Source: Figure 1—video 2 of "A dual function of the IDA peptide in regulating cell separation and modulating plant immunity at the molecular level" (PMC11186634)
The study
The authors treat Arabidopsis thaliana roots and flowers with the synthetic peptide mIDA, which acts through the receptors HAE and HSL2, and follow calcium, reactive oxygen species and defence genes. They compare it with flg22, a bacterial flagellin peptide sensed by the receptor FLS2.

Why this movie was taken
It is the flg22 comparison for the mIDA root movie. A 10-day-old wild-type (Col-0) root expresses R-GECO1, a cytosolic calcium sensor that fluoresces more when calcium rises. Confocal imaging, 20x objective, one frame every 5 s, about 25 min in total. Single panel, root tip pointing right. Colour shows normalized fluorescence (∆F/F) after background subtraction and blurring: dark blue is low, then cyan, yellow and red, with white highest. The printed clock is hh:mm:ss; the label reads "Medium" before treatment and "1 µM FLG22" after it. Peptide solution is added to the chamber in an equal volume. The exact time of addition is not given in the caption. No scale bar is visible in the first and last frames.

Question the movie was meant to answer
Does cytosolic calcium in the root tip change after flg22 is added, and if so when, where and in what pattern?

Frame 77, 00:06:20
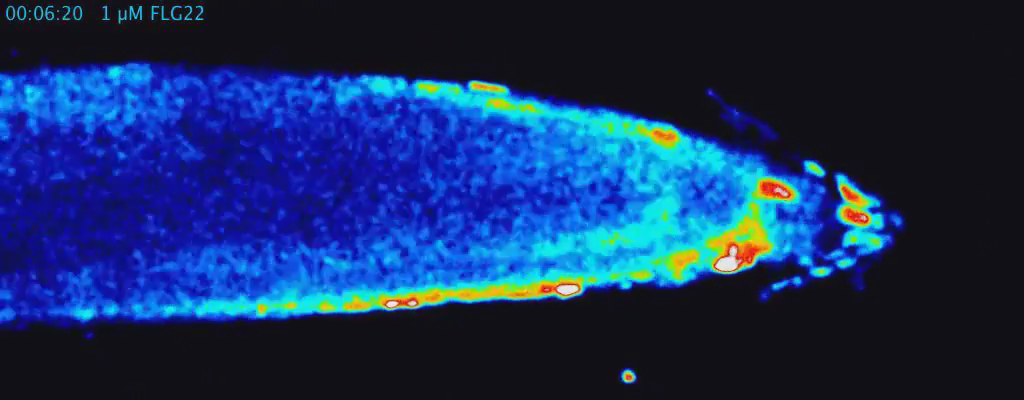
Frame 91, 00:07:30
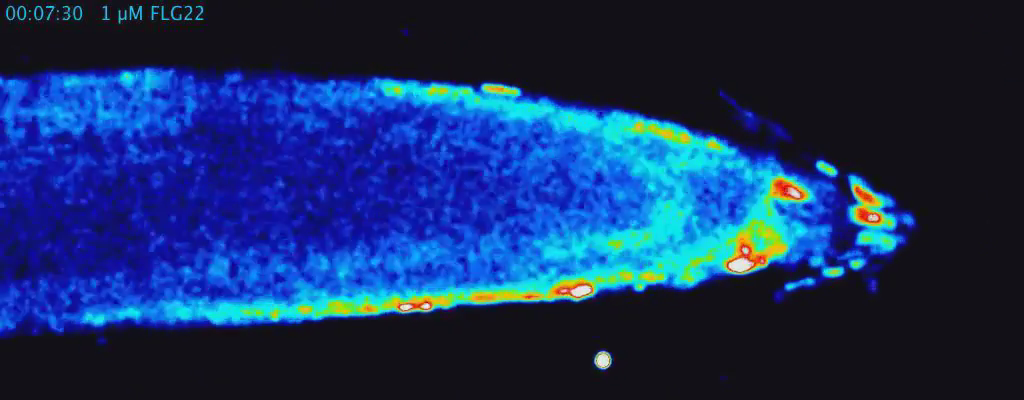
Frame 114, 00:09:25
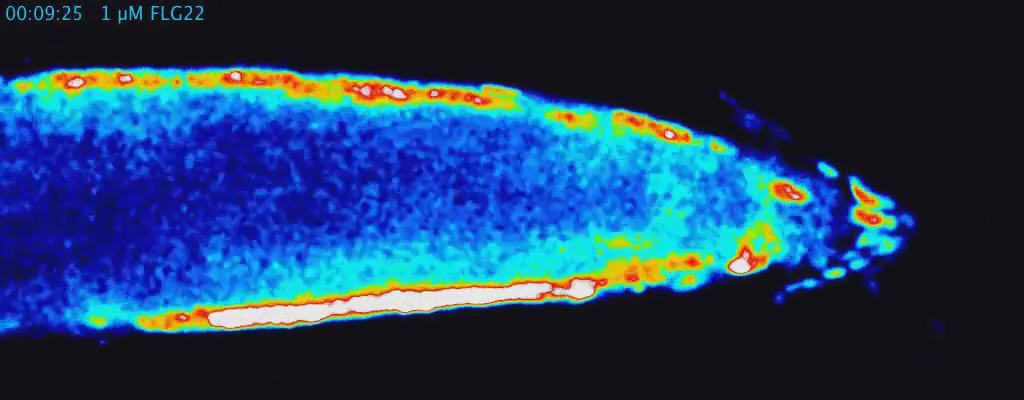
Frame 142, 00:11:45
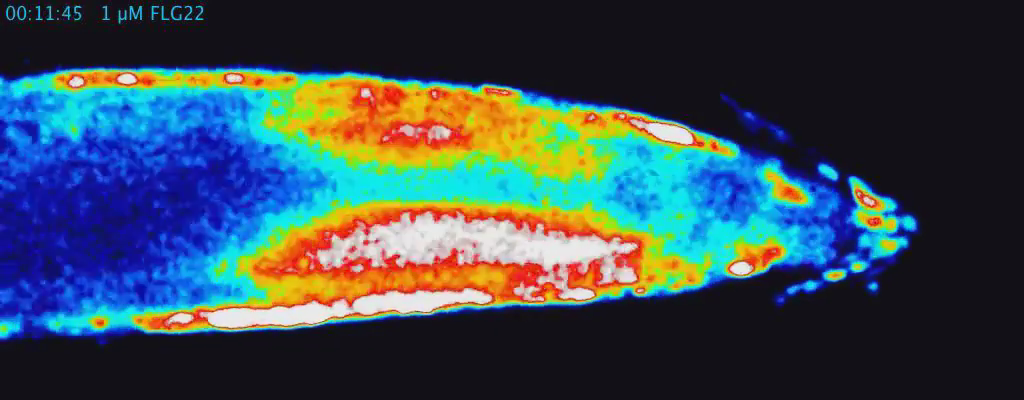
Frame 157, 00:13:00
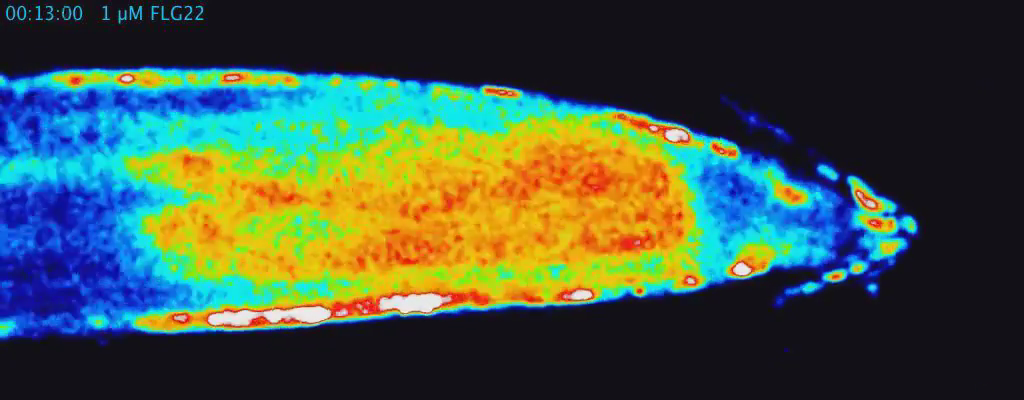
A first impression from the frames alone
Inward calcium fronts start only in one matching axial sector on both flanks, whatever the surface signal. Seen: on the stronger flank, the saturated surface band is much longer than the part from which the deep front rises (10:40, 11:20). On the other flank, the front rises at nearly the same axial level (11:20, 11:45). There the surface is less bright than the saturated near-cap stretch, which sends no matching front inward. Inference: surface calcium amplitude does not decide inward spread. Meristem tissue at one developmental level may be permissive, through symplastic coupling, wall ROS, receptor content or reporter level. The background does not predict this gate.

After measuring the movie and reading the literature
Inner calcium wave starts mid-meristem on both flanks
In one plant root given a bacterial peptide, the inner tissue first lit up with calcium at nearly the same level on both sides and the signal spread from there; on the one side where brightness could be compared, the brightest surface stretch was not where the inner wave began.

This rests on one flg22 root. The tests that would establish cause (replicates, layer markers, blocked plasmodesmata, ratiometric imaging) cannot be run on these movies.

In this root flg22 evokes two steps. An outer layer brightens along both flanks; about two and a half minutes later the inner tissue brightens, beginning in the meristem. Does the inner step begin at one axial level, and does surface brightness explain it?

On 2 of 2 flanks the inner front is first at nearly one level: at 60 px depth, x=380-400 on the lower flank and x=340-420 on the upper. A V-shaped arrival law puts the origins 40 px apart and explains 95% and 87% of timing. Brightness is separated from launch on 1 of 2 flanks. On the upper flank the near-cap surface is brightest (0.97-1.00), yet tissue beneath rises 10-17 frames later than at launch, with no inward order. On the lower flank brighter surface goes with earlier deep arrival (rho -0.62), and clipping prevents ranking the middle.

'Only one sector' is too strong. Edges are graded, and shootward tissue also lights inward once reached. The launch level also overlaps the earliest surface onset. Near the upper cap, the surface rose 8 frames later and its lag is only 3 frames longer, so timing accounts for most of the delay. On the lower flank surface onset predicts deep arrival with slope 1.00 and rho 0.88. Against a timing-only account, the upper relation is weak at other thresholds, and bright shootward surface that rose by frame ~105 did not launch early. I favour a local origin plus spread, at about even odds; a permissive zone remains possible, and slow peptide penetration could mimic spread.

Neither of the two other root movies repeats the pattern. With eATP the wave starts beside the cap and moves inward there, so near-cap tissue can carry an inward front, though in what appears to be another root and with another ligand. mIDA could not be mapped.

The paper plots the single axial origin as a chevron in Figure 1b but averages across the root, and its text places the start in the elongation zone; by that figure's scale the inner launch is about 150-175 um from the quiescent centre, which I infer is meristem. Inward root calcium waves (PMC7503278) and regional flg22 competence (PMC7042715) are known. What is left as new is this root's map of inner launch against surface signal.

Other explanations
1. Permissive developmental sector (first reader; ~25%). For: matched level on 2 of 2 flanks; early, bright shootward surface on the upper flank without its own early launch. Against: one root; the sector overlaps earliest surface onset; edges graded; eATP fronts move inward beside the cap in another root. That last point is against a general block, not against an flg22-specific one.
2. Peptide penetration or independent delayed tissue responses that look like a wave (~15%). For: no cell tracking or uncoupling; surface-to-deep lag is nearly constant (28-36 frames). Against: upper near-cap arrival is simultaneous with depth and late although that region is thinner (inference). PMC7042715 reports labelled flg22 penetrating roots.
3. Reporter level or display (~10%). For: intensity sensor, clipping, visible untreated pattern, some thresholds move the site. Against: half-rise, 80% and fixed 0.6 agree on both flanks.
4. Different outer cell types: the near-cap stretch may be lateral root cap with more layers beneath. Untestable here; compatible with any of the above.

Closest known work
Nearest opened: PMC7503278, cell-type GCaMP3 lines, which discusses inward-moving calcium waves in roots, clearest with ATP and glutamate. Same: inward order. Differs: not flg22, no launch sector in the passages read.
PMC7042715 (opened): flg22 marker responses restricted to root cap and transition/elongation zone, with FLS2-level and damage gating; cites Keinath 2015 for propagating calcium waves. Same: regional flg22 competence. Differs: transcription markers at 6 h.
PMC7474276 (opened): flg22 markers can also appear in the meristem, depending on medium. 
PMC10286661 (opened): eATP signal from the apical millimetre propagates cell to cell; coarse axial regions.
PMC4246182 (not opened; abstract opening only): FLS2 promoter pattern. Keinath 2015, R-GECO1 with flg22, was not found to read and may show the same.
Left as new: one root's map of where the inner flg22 front starts relative to the surface signal.

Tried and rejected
First whole-stack decoding gave no output; replaced by a colour lookup. Edge-strip scripts failed at the frame border (part of), then corrected. Depths 25-48 px are contaminated by the surface band outside the launch sector, so conclusions use 60 px and deeper. Threshold failures are reported above. Drift and duplicate frames rejected as causes. mIDA was tried as a comparison: too noisy to map launches.

